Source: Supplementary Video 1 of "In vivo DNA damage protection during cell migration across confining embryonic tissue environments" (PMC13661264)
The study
The authors film neural crest cells, a migratory embryonic stem-cell population, in living zebrafish embryos. They compare cells at different levels from head to tail, which move through different tissue surroundings, and ask how the cells and their nuclei cope with the journey.

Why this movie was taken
It is part of the basic description of migration at each body level, and shows the cranial (head) population in the region behind the eye, from about 10 hours post fertilization. The embryo carries the sox10:mG reporter, which labels neural crest cells. Left panel: overlay of plasma membrane (magenta) and nucleus (grey). Right panel: the nucleus channel alone, same field. Each frame is a maximum projection of a confocal stack. Anterior is left, dorsal is up. The printed clock (hh:mm:ss) runs from 00:00:00 to 04:00:00; frames appear to be about 3 min apart. Scale bar 20 µm.

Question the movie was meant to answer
What do the nuclei and outlines of cranial neural crest cells look like over time as the cells migrate, and does nuclear shape change?

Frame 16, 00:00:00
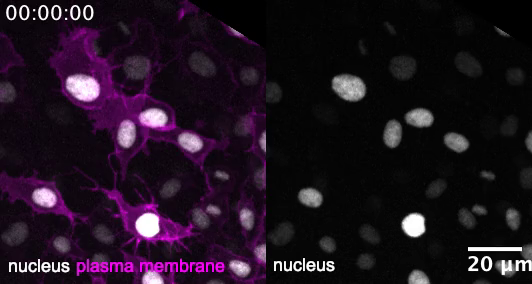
Cranial neural crest cells behind the eye are already mesenchymal and spread as filming starts. They leave the dorsal neural tube by an epithelial-to-mesenchymal transition and then, as known from other work, crawl ventrally toward the pharyngeal arches, pushing actin-driven protrusions forward and steering partly by touching one another. The nucleus is usually a cell's largest and stiffest organelle, so a tight gap between tissues can force it to deform. The movie asks whether that happens here. The sox10:mG reporter makes a chromatin label (H2B-mCherry) and a membrane label (GPI-anchored GFP) in the same cells [PMC4893160], so nuclear outlines here are chromatin outlines and the envelope itself is unseen.

For now the brightly labelled nuclei are mostly smooth ovals, roughly 9–13 µm long, without the constrictions or lobes expected of squeezing. The cells themselves are far more irregular: the most dorsal one spreads a broad, ruffled lamella, and its neighbours form a loose chain joined by overlapping lamellae and thin processes. Below them, a cell with a very bright, nearly round nucleus bristles with filopodia; strong reporter expression or chromatin compaction before division could explain that brightness. The fainter nuclei probably belong to weakly expressing or deeper cells. A still frame cannot give direction of travel, and a projection hides flattening in depth, so these ovals are a baseline for later change.

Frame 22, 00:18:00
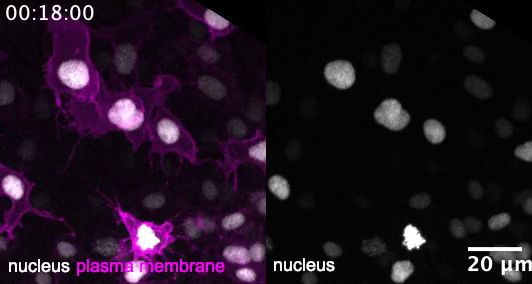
The brightest cell is probably entering mitosis, which favours chromatin compaction as at least part of its earlier brightness. Its nucleus stays smooth until about 12 minutes, then turns jagged by 18, as expected when chromosomes condense and the nuclear envelope breaks down. The cell also draws in its long processes and becomes more compact. Early apoptosis is the alternative; a metaphase plate or separating chromosomes would settle it. A faint neighbouring nucleus becomes mottled too from about 12 minutes, perhaps in prophase.

The apparently lobed nucleus in the chain is two nuclei: they approach and overlap within 6 minutes, so one cell probably slides over the other, and this is not evidence of squeezing. The most anterior cell moves about 12 µm anteriorly, trailing a thinning process, while its nucleus reorients but stays ovoid. Faint nuclei across the field share some 3–4 µm of that anterior shift, so the cell's own crawl is probably nearer 8 µm. The dorsal cell extends its lamella dorsally as its nucleus rounds up. So migration here bends nuclei little, and the most dramatic change probably comes from the cell cycle.

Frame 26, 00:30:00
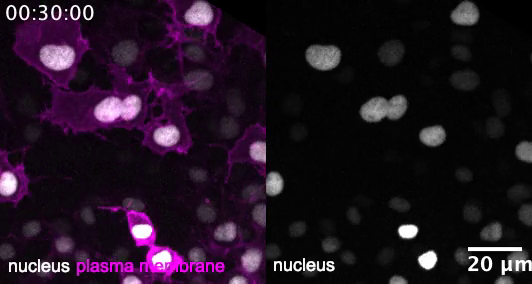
The brightest cell completes division, which rules out apoptosis. Its chromosomes line up in a metaphase plate by 21 minutes, and the cell rounds up, keeping thin retraction fibres. By 24 minutes the sister sets are separating in anaphase. By 27 an actomyosin ring has presumably pinched the cell in two, with blebs at the outer ends. At 30 a narrow neck still joins the daughters, whose chromatin masses are smooth and compact, and the more dorsal one extends a thin process, probably resuming exploration. Both stay very bright, so strong reporter expression probably contributes alongside compaction. The faint mottled neighbour also divides: two parallel chromatin bars lie about 12 µm apart by 21–24 minutes and become small ovals by 27–30.

The paired chain nuclei part partially, supporting two overlapping cells. The dorsal cell spreads anteriorly while its nucleus widens and gains a shallow dorsal dent, a mild deformation of unclear cause. The anterior cell retracts its trailing process. Many faint nuclei keep shifting together, by about 2 µm anteriorly and 1–3 µm dorsally in these 12 minutes, so tissue movement inflates apparent crawling in those directions.

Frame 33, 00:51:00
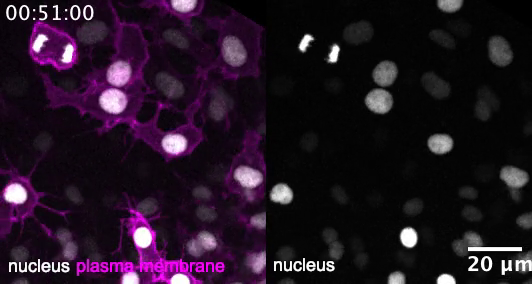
The most dorsal cell stops spreading and divides, so its mild widening and dent at 30 minutes were more likely preparation for mitosis than the deformation I suggested. Its chromatin turns coarsely mottled by 39 minutes as chromosomes condense; by 45 the cell has withdrawn its lamella and rounded up, as expected when adhesion falls and cortical tension rises. The metaphase plate is clear at 48, and by 51 anaphase has carried the sister sets about 11 µm apart, with no furrow yet.

The earlier daughters return to interphase: their chromatin masses swell into smooth ovals, consistent with decondensation, while the dorsal one regrows filopodia. A tether still links them at 39 minutes; abscission is unclear.

The paired chain nuclei separate completely by 36 minutes, confirming two cells. One then moves dorsal to its partner and extends a dorsal lamella; both nuclei stay rounded. The anterior cell sprouts long, branched filopodia without clear net advance, so it is probably probing. Rearrangement and protrusion still require little nuclear deformation.

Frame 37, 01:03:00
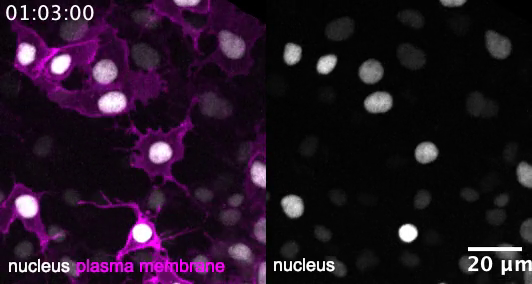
The dorsal cell finishes dividing and its daughters quickly resume spreading. By 54 minutes a furrow separates them, with small blebs at the cleft; by 57 their chromatin bars are swelling into smooth ovals, as expected when chromatin decondenses and the envelope re-forms. By 60 the posterior daughter sends a lamella posteriorly, reaching the dorsal chain cell, so adhesion and polarity recover within about 6 minutes of cleavage.

The chain loosens: its posterior-ventral member loses visible contact by 60 minutes, becomes star-shaped and moves about 6 µm anteriorly and ventrally. Several faint nuclei move dorsally instead, so drift alone cannot explain this. The ventral chain cell's facing edge then smooths, perhaps through contact inhibition of locomotion, while its nucleus lengthens modestly.

The anterior cell withdraws its long filopodia and shifts posteriorly and ventrally, reversing its earlier crawl. The older dorsal daughter grows a roughly 25 µm branched process while its nucleus stays round. In a cell at the posterior edge, level with the star-shaped cell, the nucleus looks notched at 54–57 minutes, possibly real indentation, possibly overlap with another nucleus. A second posterior cell, farther dorsal, keeps a smooth oval nucleus until 60 minutes, then gains a shallow dent by 63.

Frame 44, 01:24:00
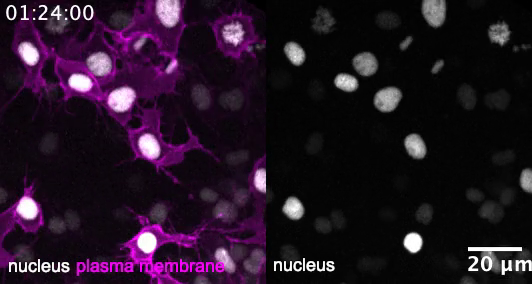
Mitosis again accounts for the most drastic nuclear changes. The dorsal-posterior cell, whose nucleus was only shallowly dented at 63 minutes, becomes bean-shaped by 66–69 and deeply cleft by 81, then by 84 has rounded up around jagged chromosomes. This is a different cell from the notched one at the posterior edge, which has not condensed. A weakly labelled nucleus also bends at 66–69 minutes, condenses by 75 and reaches metaphase at 78 and anaphase at 81; its sister chromatids are about 15 µm apart by 84. The clefts are therefore probably premitotic, perhaps from microtubules pushing or pulling on the nuclear envelope: centrosome-mediated envelope invaginations are known as other cells enter mitosis [reviewed in PMC10791920]. A neighbour pressing on them is not excluded. A third, faint nucleus condenses dorsally.

The star-shaped cell rejoins the chain: it sends a process to the ventral chain cell by 69–75 minutes, then a broader dorsal lamella. Its nucleus lengthens as the cell stretches, then turns and partly rounds up, a modest, reversible change. The dorsal cell's posterior daughter crawls about 10 µm ventrally and posteriorly, filling in beside the chain. The older dorsal daughter replaces its long process with new posterior ones. Small fragments moving dorsally at the posterior edge may be apoptotic debris, possibly carried by a phagocyte.

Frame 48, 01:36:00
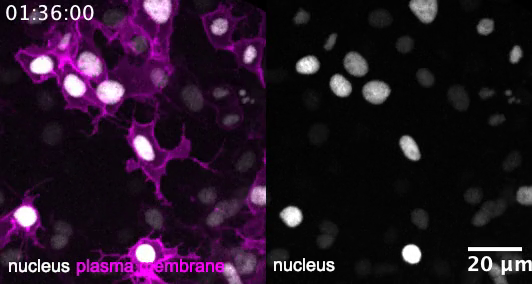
Mitosis finishes in the dorsal-posterior cell, confirming that its deep cleft came just before division: its plate is aligned at 87 minutes, two furrowed daughters hold separated chromatids by 90, and by 96 they have smooth nuclei and angular, spreading outlines. The faint dorsal nucleus that was condensing reaches anaphase by 93. A weak posterior nucleus forms a plate at 90–93 and appears as two masses by 96. Rounded fragments beside it are probably apoptotic debris.

The star-shaped cell's contact with the chain proves temporary. By 90 minutes its broad link to the ventral chain cell is gone, and its nucleus narrows into a longer oval, perhaps because cytoskeletal tension aligns with the cell's long axis. Meanwhile the dorsal cell's anterior daughter moves about 6 µm posteriorly and ventrally and the ventral chain cell about 5 µm anteriorly and dorsally, packing the group closer while fine processes explore ventrally. Their nuclei turn or change aspect slightly without constricting. The large dorsal-edge nucleus becomes wedge-shaped, from either compression or approaching mitosis.

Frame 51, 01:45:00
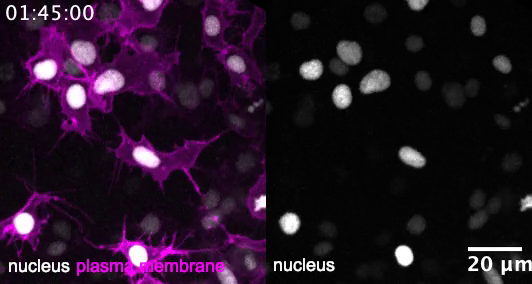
The star-shaped cell repolarises along an axis toward its posterior lamella, and its nucleus turns with it. From 96 to 105 minutes the cell loses ventral processes, broadens that lamella and regrows thin branches; the nucleus stays a long, smooth oval and shifts only about 3 µm. Cytoskeletal forces on the envelope probably rotate it, since nothing visible is squeezing it.

The chain spreads apart again. One anterior cell extends a broad lamella ventrally and its nucleus follows by about 4 µm, while the two nuclei dorsal and posterior to it shift dorsally. The posterior one becomes pear-shaped, perhaps from tension, crowding or approaching mitosis.

Mitosis continues: a nucleus at the posterior edge turns from smooth to jagged, as expected for condensing chromosomes. In the chain, a narrow, faint post-anaphase nucleus swells into an oval and moves about 9 µm ventrally, and the recently divided posterior daughters keep smooth ovals as they spread. The wedge-shaped dorsal nucleus is leaving the field, so its cause remains unresolved.

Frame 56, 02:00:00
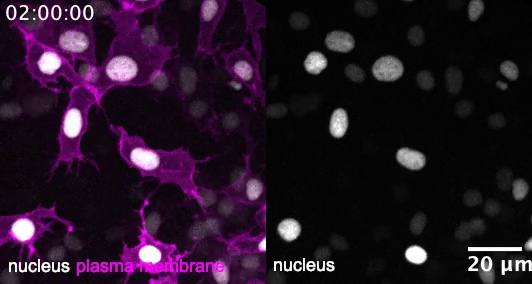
One chain cell breaks forward ventrally, giving a clear case of a nucleus elongating with migration rather than before mitosis. From 105 to 120 minutes its nucleus travels about 10 µm and stretches from roughly 9 µm to 10 by 111 minutes and nearly 11 by 117, with at most a shallow dent in one side at 111–114. The cell's front first sends out a long filopodium, then broadens into a fan, while its rear narrows but still contacts its neighbours. Traction at the front against this tether probably stretches the nucleus; lateral confinement is possible, though no deep constriction shows. By 120 minutes a fine process from that rear junction reaches the star-shaped cell, restoring probable contact.

The pear-shaped nucleus becomes a broad oval by 108 minutes and moves about 6 µm dorsally and posteriorly. It has not condensed, so transient tension or crowding now fits better than approaching mitosis.

The jagged nucleus at the posterior edge was indeed mitotic: its sister sets are separated by 108 minutes, and the visible daughter nucleus is a smooth oval by 120.

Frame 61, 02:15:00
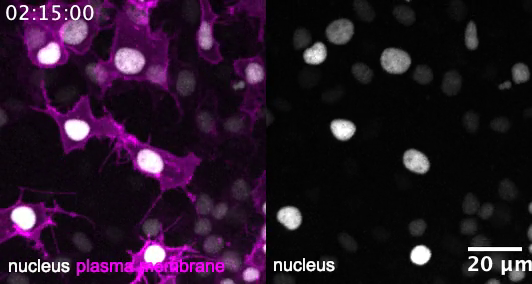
The cell that broke forward ventrally abandons that front and repolarises toward the star-shaped cell. By 126 minutes its fan has collapsed and its dorsal tether has thinned and is letting go, while filopodia sprout posteriorly; these broaden into a lamella by 132 and make branched contact with the star-shaped cell by 135. Its nucleus moves only about 3 µm, shortens from roughly 11 to 9 µm, widens and turns toward the new axis. This relaxation after release supports tension, rather than a fixed tight gap, as the cause of the earlier stretch.

A slender cell at the posterior-dorsal edge now shows the strongest elongation seen alongside apparent movement. Its nucleus narrows to about 4 by 11 µm by 129 minutes, stays tapered, and shifts roughly 10 µm ventrally. Lateral squeezing or axial tension could explain this, as could a flattened nucleus turning edge-on.

By 135 minutes the bright anterior chain nucleus is notched and its cell more compact, perhaps before mitosis, though a faint neighbouring nucleus could be pressing on it.

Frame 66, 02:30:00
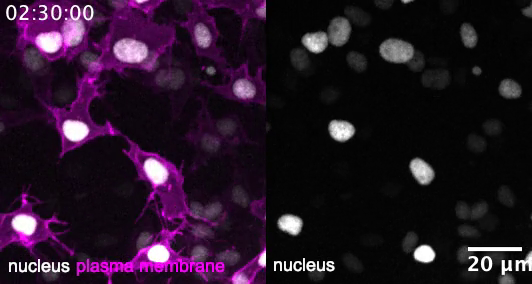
The two joined chain cells meet, then pull apart, a sequence consistent with contact inhibition of locomotion. Their broad overlap at 138–141 minutes narrows to a bridge by 144, and by 150 only a fine thread, at most, remains. The cell that had turned toward the star-shaped cell now sends a process dorsally, reaching the large dorsal cell by about 144–147 minutes. The star-shaped cell shifts its lamella ventrally toward the very bright cell, and its nucleus follows by about 4–5 µm, becoming slightly slimmer.

The dorsally reaching cell's nucleus becomes bean-shaped at 138–144 minutes, then largely smooths by 150 without condensing. Such a reversible dent during repolarisation probably reflects cytoskeletal force rather than mitosis.

The slender posterior-dorsal nucleus relaxes to roughly 6 by 9 µm while staying nearly in place, so its narrowing was temporary, although rotation remains possible. The notched anterior nucleus changes between wedge and notched oval without condensing, so my premitotic suggestion weakens; crowding by its neighbour fits better.

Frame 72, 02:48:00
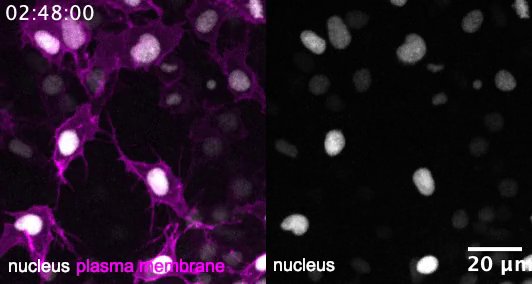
The star-shaped cell and its chain neighbour re-form contact, then let go again. The fine thread of 150 minutes thickens into a tapered bridge by 156 and holds until about 162. By 165 it has released: the star-shaped cell's process swings dorsally, while the chain cell sends a new front ventrally, with filopodia nearing the bright anterior-ventral cell by 168. The chain cell's nucleus turns onto this axis and follows by about 5 µm, staying smooth. The star-shaped cell's nucleus becomes briefly triangular at 156 minutes, when processes pull in several directions, then returns to an oval, probably an elastic response to tension.

A faint nucleus below the large dorsal cell divides, forming a plate by 162 minutes and two chromatid sets about 11 µm apart by 168. The large dorsal nucleus develops a deep notch and the anterior-ventral one a shallower notch; neither has condensed, so premitotic change and local force remain possible. The notched anterior nucleus smooths into a longer oval, further weakening a premitotic explanation there.

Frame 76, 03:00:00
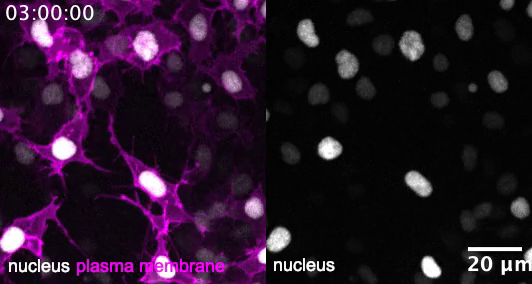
A neural crest cell's nucleus narrows sharply as it moves, the clearest constriction so far. Beside the bright anterior nucleus at the dorsal side, a smooth oval tapers ventrally by 171 minutes, narrows at its leading end by 174, then forms an hourglass at 177, about 13–14 µm long with a waist near 4 µm. By 180 it is a single, shorter oval with a slight dent, about 12 µm ventral of its start, so the passage takes under 10 minutes. A bright membrane band crosses the waist, so the nucleus is probably pushed or pulled through a gap between neighbours, then recoils elastically. Its chromatin stays fine-textured throughout, so condensation is not what shapes it. This qualifies my earlier view that migration needs little nuclear deformation.

The anterior-ventral nucleus bends into a deep bean by 171 minutes, then smooths as it moves about 8 µm anteriorly and ventrally; it has not condensed, so premitotic change and local force both remain possible. The large dorsal nucleus loses its notch, which a faint nucleus had occupied, suggesting pressure; its coarse mottling by 180 may mark prophase. The faint dividing cell's daughters now have round nuclei. The star-shaped cell contacts the very bright ventral cell.

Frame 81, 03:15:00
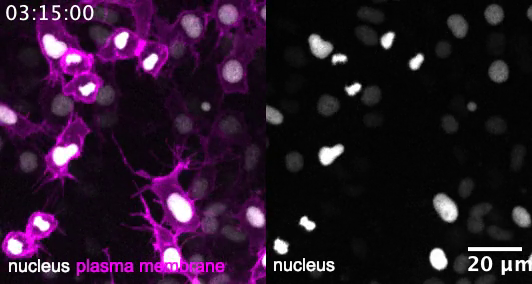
Three neural crest cells enter and complete chromosome separation almost together, which changes how I read their earlier nuclear deformation. The large dorsal cell's mottling was indeed prophase: its chromosomes are jagged by 183 minutes, aligned by 186–189, and in two daughters by 192. The cell with the hourglass nucleus follows, with coarse chromatin by 183, rounding up around jagged chromosomes by 186 and splitting by 195, so that constriction came only 9 minutes before its chromosomes were fully condensed. Squeezing remains plausible, but approaching mitosis may have contributed. The anterior-ventral cell also turns lumpy by 183, is jagged by 186 and has divided by 195, so its deep bend came about 12 minutes before condensation and may have been premitotic.

The chain cell beside it shortens its processes while its nucleus becomes heart-shaped by 192, then club-shaped; this may be premitotic or local force, since chromosomes have not visibly condensed. By contrast, the star-shaped cell's nucleus advances about 13 µm ventrally and posteriorly into its former lamella, widening but staying smooth, while branched filopodia sprout dorsally. Translocation here requires no visible constriction.

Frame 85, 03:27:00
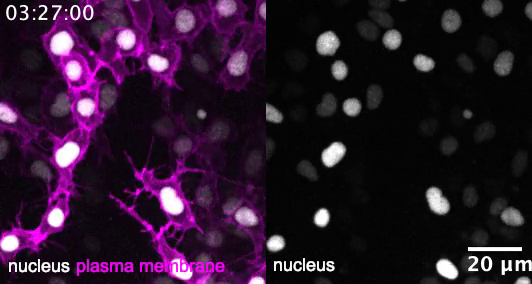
The neural crest cells rebuild their chain as all three recently divided pairs return to interphase. Their compact chromatin swells into smooth nuclei, mostly by 201 minutes, consistent with decondensation and envelope re-formation, while the cells flatten and sprout processes. The hourglass cell's daughters shift about 4–7 µm ventrally without renewed constriction. The more dorsal of the anterior-ventral daughters sends filopodia toward the chain cell, which answers with a ventral process; they meet by about 201–204 minutes and the link thickens by 207. The chain cell also joins the hourglass cell's ventral daughter above, so cells probably regain adhesion and neighbour-guided polarity within minutes of dividing.

The chain cell's club-shaped nucleus becomes kidney-shaped at 198 minutes, then a broad oval without condensing, favouring reversible local force over approaching mitosis. The bright anterior nucleus at the dorsal side also loses its notch, which faced a daughter, suggesting pressure. The star-shaped cell's nucleus retreats about 4 µm dorsally and anteriorly toward renewed protrusions and gains a side notch by 207; tension or early premitotic change could explain it.

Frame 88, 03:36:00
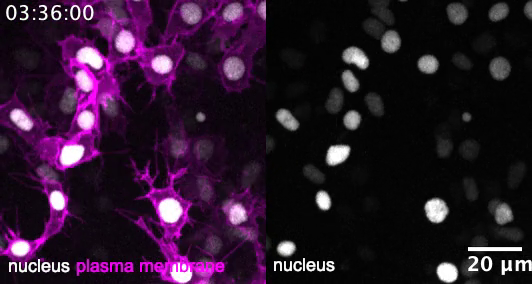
The bright anterior cell at the dorsal side crawls about 12 µm posteriorly and ventrally past a daughter of the hourglass cell, and its nucleus bends around that neighbour. The nucleus is nearly round at 207 minutes, flattens on the side facing the daughter by 210, and is kidney-shaped by 216, while the cell spreads a lamella beyond the daughter. The daughter's nucleus also narrows, so mutual pressure plus traction fits best. This cell has not visibly condensed its chromosomes, but approaching mitosis remains possible.

The star-shaped cell is probably entering mitosis, favouring the premitotic reading of its notch: its nucleus becomes heart-shaped at 210 minutes, then rounder, lumpy and mottled by 213–216, while the cell compacts and shortens many of its branches.

The link between the chain cell and the anterior-ventral daughter thins at 210 minutes and is lost by about 213–216. The chain cell now meets the anterior-edge cell through a broad lamella whose owner is unclear, and its nucleus becomes angular and turns, probably under redirected tension.

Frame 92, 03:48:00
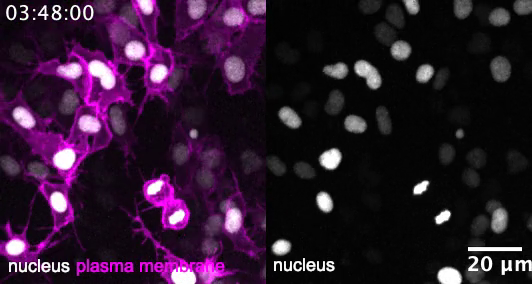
The star-shaped cell divides, confirming the premitotic reading of its notch. Its chromosomes are jagged by 219 minutes and form an edge-on plate at 222; at 225 they look like a ring, probably the plate seen face-on as the spindle rotates. By 228 a furrow divides the cell, with sister sets about 13 µm apart. Its branched processes shorten as it rounds up.

The bright anterior cell keeps pushing posteriorly and ventrally. Its nucleus bends most deeply at 219, with a waist near 4.5 µm, partly smooths by 225, then bends again into a waisted shape about 12–13 µm long at 228. At 228 the concavity faces the membrane of the hourglass cell's dorsal daughter, so squeezing between neighbours fits, but approaching mitosis remains possible because chromosomes have not condensed. A faint nucleus near its advancing lamella also looks slender, about 3.5 by 9 µm at 225–228, either squeezed or turned edge-on. The dorsal daughter moves about 6 µm anteriorly and dorsally, perhaps through contact inhibition, its nucleus tapering into the new front. Its sister extends a posterior lamella, and its nucleus turns, becomes briefly bean-shaped, then recovers: reversible force again. The chain cell reconnects ventrally with the anterior-ventral daughter as its nucleus rounds up.

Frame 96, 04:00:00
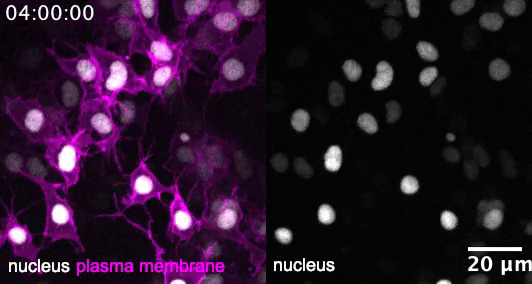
The star-shaped cell's daughters return to interphase and pull apart. Their chromatin is still bar-like at 231 minutes, swells by 234 and becomes smooth and nearly round by 240, as expected with decondensation and envelope re-formation. They spread filopodia and tapered processes as their nuclear spacing grows from about 13 to 19 µm, though a thin connection remains.

The bright anterior cell's waisted nucleus broadens by 234 minutes, then becomes kidney-shaped again by 240, without condensing. Its new concavity faces the hourglass cell's dorsal daughter, which has returned about 6 µm posteriorly while its own nucleus rounds up. Changing pressure between neighbours, plus traction, probably reshapes a nucleus that can recover, though later mitosis remains possible. The chain cell narrows, and its nucleus elongates dorsoventrally without constricting.

Over these four hours, most nuclei stay smooth ovals while cell outlines change constantly. Migration bends nuclei transiently, whereas mitosis brings the most drastic changes and probably some preceding clefts.

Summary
Cranial neural crest cells behind the eye migrate as a loose, changing network of mesenchymal cells. Lamellae and filopodia extend, touch neighbours and withdraw, and the nucleus follows the cell's changing axis. The chain loosens by 63 minutes. A cell breaks ventrally at 105–120 minutes, then repolarises toward a neighbour by 135 as its stretched nucleus shortens. Contacts between the same cells form and release repeatedly, consistent with contact inhibition of locomotion. The tissue as a whole drifts roughly 10 µm anteriorly, mostly in the first 105 minutes, so early anterior crawling is partly passive.

Cells keep dividing as they travel: at least a dozen divisions occur among bright and faint cells. They retract, round up, separate their chromosomes and regrow protrusions within minutes, as at 18–30, 39–60 and 219–240 minutes; three bright cells divide nearly together at 183–195. At 171–180 minutes one nucleus becomes an hourglass beside its neighbours, then recovers shortly before mitosis. At 207–240 minutes another bends around a neighbouring cell. By 240 minutes the labelled cells form a more crowded network, through division and probably arrivals from outside the field.

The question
Yes, nuclear shape changes, but usually modestly and reversibly. Most interphase nuclei are smooth ovals or nearly round (0, 63 and 135 minutes; median length about 1.3 times width), while cell outlines change constantly among broad, star-shaped, tapered and branched forms. Migrating nuclei stretch, dent or bend, most clearly at 111–120, 177, 219 and 228–240 minutes, without persistent constriction: the tightest waist, about 4 µm at 177 minutes, is gone by 180. The most drastic changes belong to mitosis (for example 195 minutes), and several clefts precede it.

The movie answers the descriptive question clearly for the bright cells, but the cause of deformation only partly. Surrounding tissue is mostly unlabelled and projection hides flattening in depth. One field cannot compare body levels, but in the study's companion mid-trunk movie migrating nuclei look far more lobed, and for longer, than any here, though some of those outlines may be overlapping nuclei.

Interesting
First, several nuclei become notched or cleft before dividing (66–84, 165–186 and 207–219 minutes). Microtubules may push or pull on the envelope before it breaks down; centrosome-mediated invaginations are known as other cells enter mitosis [reviewed in PMC10791920]. The reporter marks chromatin, not the envelope [PMC4893160]. I am moderately confident of the link, but not the cause: other notched nuclei smooth without dividing, and the brightest cell's nucleus stays smooth until just before it condenses (12–18 minutes). Cell-cycle, lamin and centrosome reporters, with acute dynein inhibition, would test it.

Second, nuclei often bend facing another crest cell, so neighbours, and not only surrounding tissue, may confine them. I am moderately confident of the association at 207–240 minutes, less so of pressure. Three-dimensional imaging with surrounding tissue labelled, plus laser ablation of the neighbour, would separate pressure from traction; cutting a tether would test the stretch at 111–120 minutes.

Third, three bright cells divide within about 12 minutes (183–195). Shared lineage or local signals could coordinate them, but chance is quite possible, so confidence is low. Lineage tracking and comparing mitotic timing with randomised data across embryos would tell.

